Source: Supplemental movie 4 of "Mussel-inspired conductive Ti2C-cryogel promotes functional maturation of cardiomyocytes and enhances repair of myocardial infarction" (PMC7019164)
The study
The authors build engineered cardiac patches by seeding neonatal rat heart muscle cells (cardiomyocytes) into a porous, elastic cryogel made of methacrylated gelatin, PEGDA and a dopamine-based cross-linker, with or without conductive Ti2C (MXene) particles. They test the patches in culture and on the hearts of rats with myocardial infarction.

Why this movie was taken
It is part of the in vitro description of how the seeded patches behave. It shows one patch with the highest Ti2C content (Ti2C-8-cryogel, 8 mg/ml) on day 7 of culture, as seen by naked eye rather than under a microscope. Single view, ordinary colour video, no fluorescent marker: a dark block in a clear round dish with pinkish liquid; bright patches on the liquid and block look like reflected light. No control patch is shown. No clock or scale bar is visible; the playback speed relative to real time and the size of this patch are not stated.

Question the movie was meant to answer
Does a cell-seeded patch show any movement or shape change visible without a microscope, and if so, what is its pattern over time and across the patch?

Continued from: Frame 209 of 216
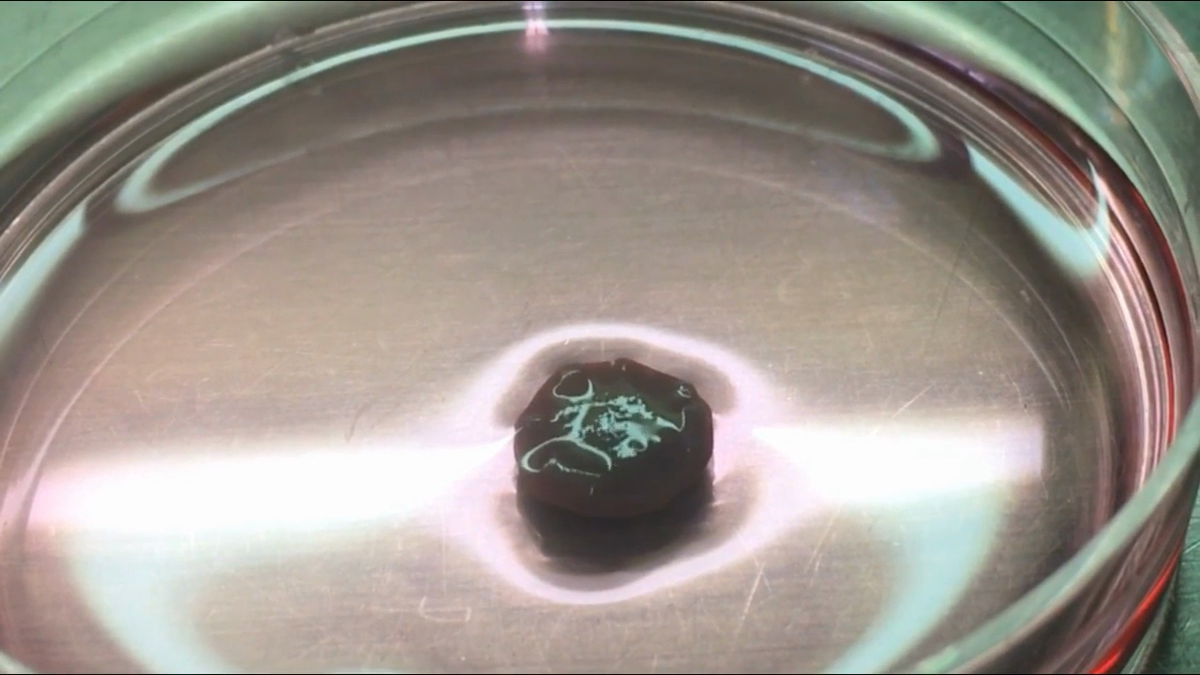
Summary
The patch is neonatal rat cardiomyocytes in an elastic, Ti2C-loaded gel, and it beats throughout the movie. Spontaneous excitation, calcium release and sarcomere shortening should bend the pore walls, and calcium removal and gel recoil should restore them. Its wet upper face alternates between a separate front arch (frames 1, 13, 26, 59, 105, 130, 150, 176, 198, 208) and a shape in which the arch rim lies back against the streak behind it (frames 9, 20, 31, 64, 77, 100, 135, 146, 181, 204). The cycle repeats about every 11.5 frames from frame 1 to 208, some 18 cycles, with intervals varying by only about 0.3 frame and no pause. At 25 to 30 frames per second in real time that would be about 130 to 155 beats per minute; cultured neonatal rat cells beat near 129 per minute in one study (PMC3440323). The last frames, from about 209, are a frozen picture and say nothing about the muscle. The hand-held view drifts, so the rhythm is clear only once the dish is taken as the reference.

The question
Yes. The patch shows small, repeated, regular movement without a microscope. All visible parts of its upper face (front, centre and both sides) share the rhythm and change within about a frame of each other, which fits the synchronous beating of coupled cells. The picture refreshes fine detail about every fifth frame, so conduction delays shorter than this could be missed, and one strong region could tilt the whole face. The front reflection swings by about one percent of the block's width, but this is a magnified tilt or bend: width changes by less than a tenth of a percent, so shortening of the whole block is not shown. The front edge of the liquid collar around the patch moves in the same rhythm, while reflections near the dish rim do not, so rocking of the whole dish is unlikely. Which shape is contracted stays undecided, because the two last equally long and are entered equally fast. With no control in this movie, it cannot show that Ti2C causes the motion.

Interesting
1. The rhythm is very even here, whereas in the paper's microscope movie the edge of a Ti2C-8 patch beats less evenly, with gaps of about 14 to 20 frames and one longer pause. Different patches, temperature or handling could explain this, and neither movie's frame rate is stated. Confidence is moderate. Long recordings with extracellular electrodes would test stability.

2. In that microscope movie the one Ti2C-free edge shows no repeated movement, while edges with Ti2C do. Better coupling or maturation on a conductive gel is possible, and other conductive scaffolds raised beating rates and connexin-43 (PMC9796457), but a single field may simply hold few cells. Confidence is low. Many fields per gel, optical mapping and gap-junction blockade would test it.

3. The block's two side edges sway the same way together by about a tenth of a percent of its width, and the liquid collar at its front shifts each beat. The muscle may rock the block on its base more than it squeezes it, perhaps because cells are unevenly distributed. Confidence is low. Side-view tracking of surface beads, with a cell-free patch and a reversible myosin inhibitor such as blebbistatin, would test it.

